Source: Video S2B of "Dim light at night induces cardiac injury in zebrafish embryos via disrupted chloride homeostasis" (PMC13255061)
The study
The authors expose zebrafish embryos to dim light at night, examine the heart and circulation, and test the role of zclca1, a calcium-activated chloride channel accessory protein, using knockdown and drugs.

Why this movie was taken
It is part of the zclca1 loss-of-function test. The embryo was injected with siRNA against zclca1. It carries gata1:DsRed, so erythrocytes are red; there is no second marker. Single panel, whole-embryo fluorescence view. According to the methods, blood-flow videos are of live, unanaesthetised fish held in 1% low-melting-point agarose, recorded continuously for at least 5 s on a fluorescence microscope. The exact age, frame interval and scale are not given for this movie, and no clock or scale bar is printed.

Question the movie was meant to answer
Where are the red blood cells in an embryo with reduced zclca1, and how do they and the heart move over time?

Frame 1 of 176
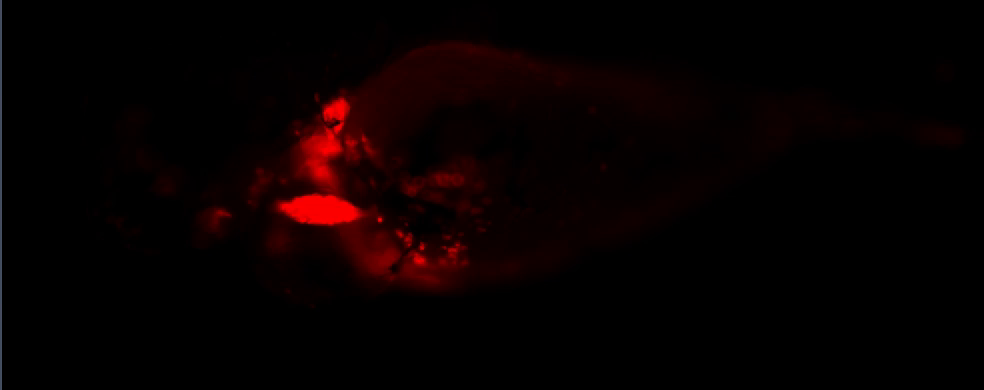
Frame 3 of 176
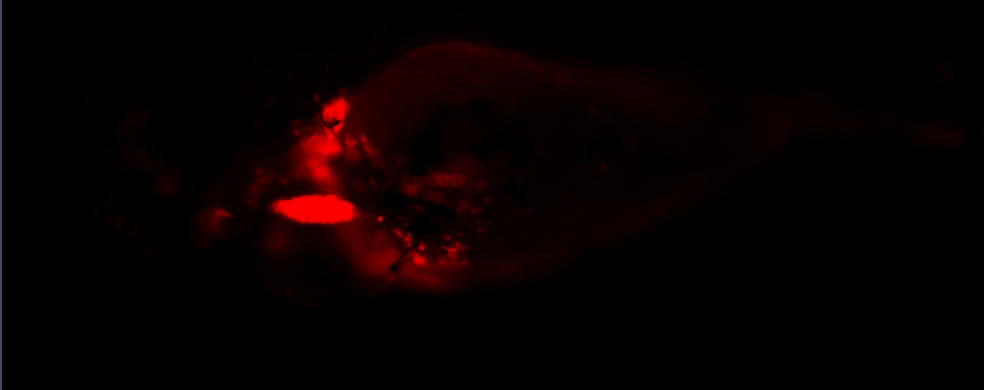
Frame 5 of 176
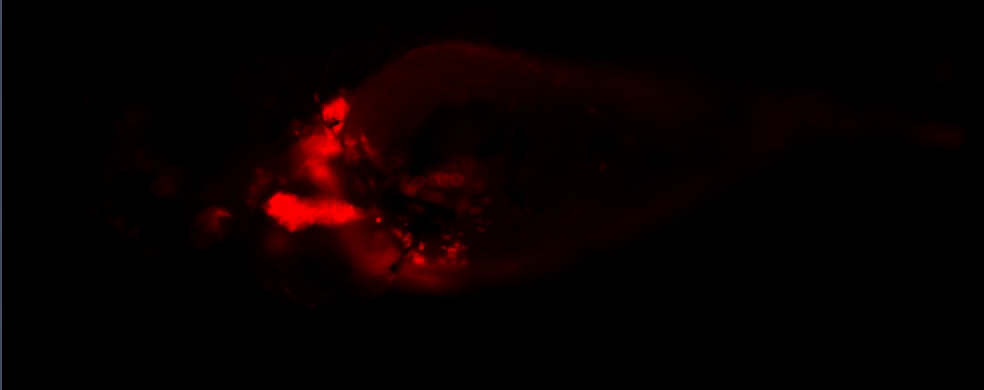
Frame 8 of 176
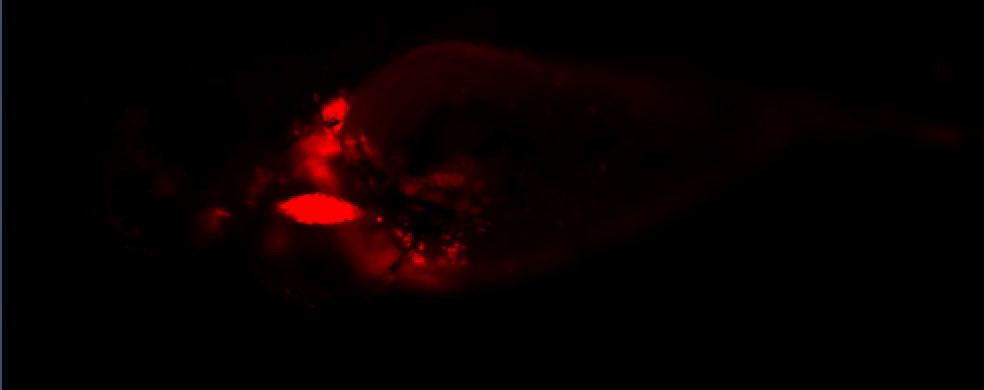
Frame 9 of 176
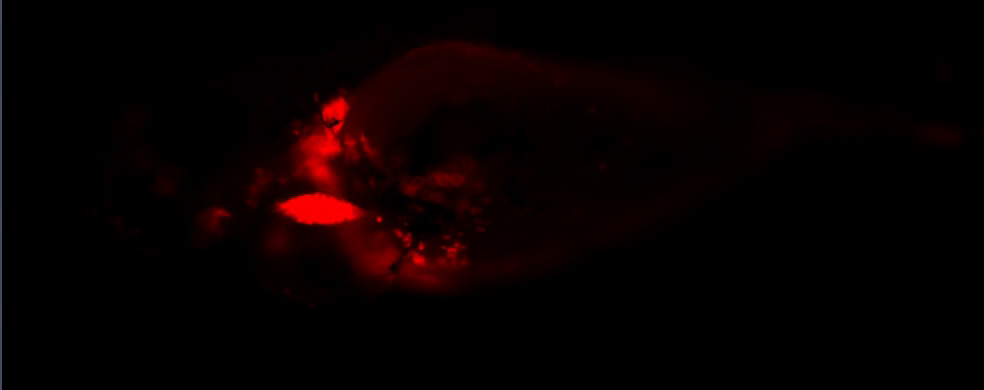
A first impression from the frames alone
The atrium refills each beat although its only visible inlet is a faint thread, so much of the blood may be recycled within the heart. Seen: the yolk-side region, probably the atrium, narrows as the head-side region fills (frames 5, 31, 71, 81, 156, 167). It is then again a dense spindle of about the original size (frames 8, 36, 74, 86, 158, 176), often within one distinct image. The only visible link to the venous side is a faint thread to one stationary cell, and no erythrocytes appear ahead of the heart. Inference: the thread looks far too thin and dim to supply each refill, so simple mass balance favours blood falling back from the head-side region. The states with a full spindle and a dim head-side remnant (frames 66, 101, 141, 151) fit regurgitation as well as normal ventricular ejection. Earlier notes treated this overlap as giving no support to backflow; the thin inlet shifts the balance slightly towards it. An inlet hidden behind the saturated spindle remains possible.

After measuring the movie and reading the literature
Trapped blood may shuttle between heart chambers
In the one knockdown embryo filmed, the heart refills about 21 times while no red-cell movement is measured in the vessels that can be seen, so much of the blood probably passes back and forth between the chambers, although no backward-moving cell was tracked.

What is missing comes first. Backflow needs single cells seen crossing from ventricle to atrium, and valves seen failing. Neither can be tested here: there are about three distinct images per beat, 66% of the full atrium's bright area is saturated, and there is no endocardial marker. A simple balance also fails: the ventricle swings by 68,732 counts but the atrium by only 6,497+-4,366, and total heart signal is 13% higher when the ventricle is full. Saturation can explain this, but so could entering blood.

What is seen, in one embryo over about 21 beats: the yolk-side chamber, probably the atrium, dims as the head-side chamber, probably the ventricle, fills, and returns to the same size (CV 2% over 24 images). Refill inside one image is a sampling limit.

The first reader's argument from a thin inlet is weak. The thread is 40-50% of the spindle's width, beats, and is brightest when the atrium is full, as an inlet would be. Two larger bright areas touch or overlie the spindle and could be veins.

The stronger evidence is stillness elsewhere. Averaged over the beats, the region ahead of the heart changes by 0.7% of the ventricle's swing, and an added 2% pulse is recovered. At matched brightness outside the heart, median variation is a quarter to a sixth of the scramble control's, and the 95th percentile about a fifth. A beat-locked pulse test cannot speak for veins, because it also misses moving veins in the control. Thread and venous end pulse at 9% and 14% of the ventricular swing, so some exchange there is likely. None of the four other movies measured shows such stillness; the knockdown is one of one.

Inference: blood leaves the ventricle, is not seen ahead, and the atrium refills, so much of it probably returns. I put this at 65%. A hidden inlet or outlet in this tilted fish is the main rival (20%).

The paper plots near-absent tail flow in knockdowns (Fig 3G, Fig S4) and captions this movie 'impaired ventricular emptying'. I found no mention of backflow in the passages read. The movie adds that the ventricle visibly empties without visible output.

The pattern is known: cold-exposed medaka with oedema and blood masses, ybx1 zebrafish, and normal young hearts in part. Only its possible occurrence in a zclca1-siRNA embryo is left as new, and cause is untested.

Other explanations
1. One-way pumping with hidden inlet or outlet (about 20%). For: saturation, overlap, tilt, loose wedge bound; total heart signal rises 13% when V fills; thread brightest when A is full. The beat-locked test would also miss steady venous flow: in the control it finds no significant pulse in duct (2,847+-4,412), trunk (3,434+-4,528) or head (1,308+-2,089) although blood moves there. Against: low variation in all visible vessels and no pulse ahead.
2. Blood oscillates between atrium and the venous pole as the main route (about 10%; likelier as a part). For: thread and venous end beat-locked at 9% and 14% of V. Against: smaller than V's swing, and partly motion of the atrial pole and nearby cell.
3. The packed blood only deforms or shifts focus (about 5%). Against: V area above 150 falls from 316 to 23 px as A brightens.
4. Duplicate-frame or display artefact: rejected for the beat, accepted for the instant-looking refill.

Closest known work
Nearest: PMC3936829 (opened, passages): cold-exposed medaka with back-and-forth blood flow in the heart, severe oedema, and masses of blood cells in heart and vessels. Same picture; differs in species and cause.
PMC10730018 (opened, passages): zebrafish ybx1 mutants leak many red cells back into the atrium in ventricular systole, shown by cell motion at 5 dpf; here direction is only inferred.
PMC2773122 (opened, passages): normal zebrafish at 36-58 hpf have reversing flow at the atrioventricular canal (35% of the cycle in controls at 48 hpf), so some backflow can be normal at a young age.
PMC3197495 (opened, passages): beta-lapachone, linear heart, oedema, lost circulation; no shuttling in passages read.
PMC1523202 (opened, passages): cadherin2 loss, large pericardium, weak peripheral flow; no shuttling in passages read.
PMC6831700 (abstract only): valve ablation raises retrograde flow.
Left as new: only the possible occurrence in a zclca1-siRNA embryo; a search for CLCA1 in zebrafish heart found only the source paper.

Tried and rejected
Block-wise motion residual did not separate fish at chosen sites (control duct 0.032, wedge 0.020; control tail 0.033, knockdown tail 0.035), perhaps because the control has near-duplicate images; replaced by brightness-matched variation. The median of that measure alone is not specific: the dLAN fish mmc7 also has low medians at bright levels (0.016, 0.024), though its 95th percentiles are high (0.281, 0.243). The control's arch pulse (29,172+-4,616, 43% of heart) comes from a box next to the heart and may include heart motion, so it is not relied on. The pulse test as evidence on veins: rejected, since it misses control veins. Constant A+V area: rejected as proof. Whole-yolk registration: replaced by local template. Constant-period folding: jitter too large to order emptying shapes. First reader's mass-balance argument from a thin thread: weak.

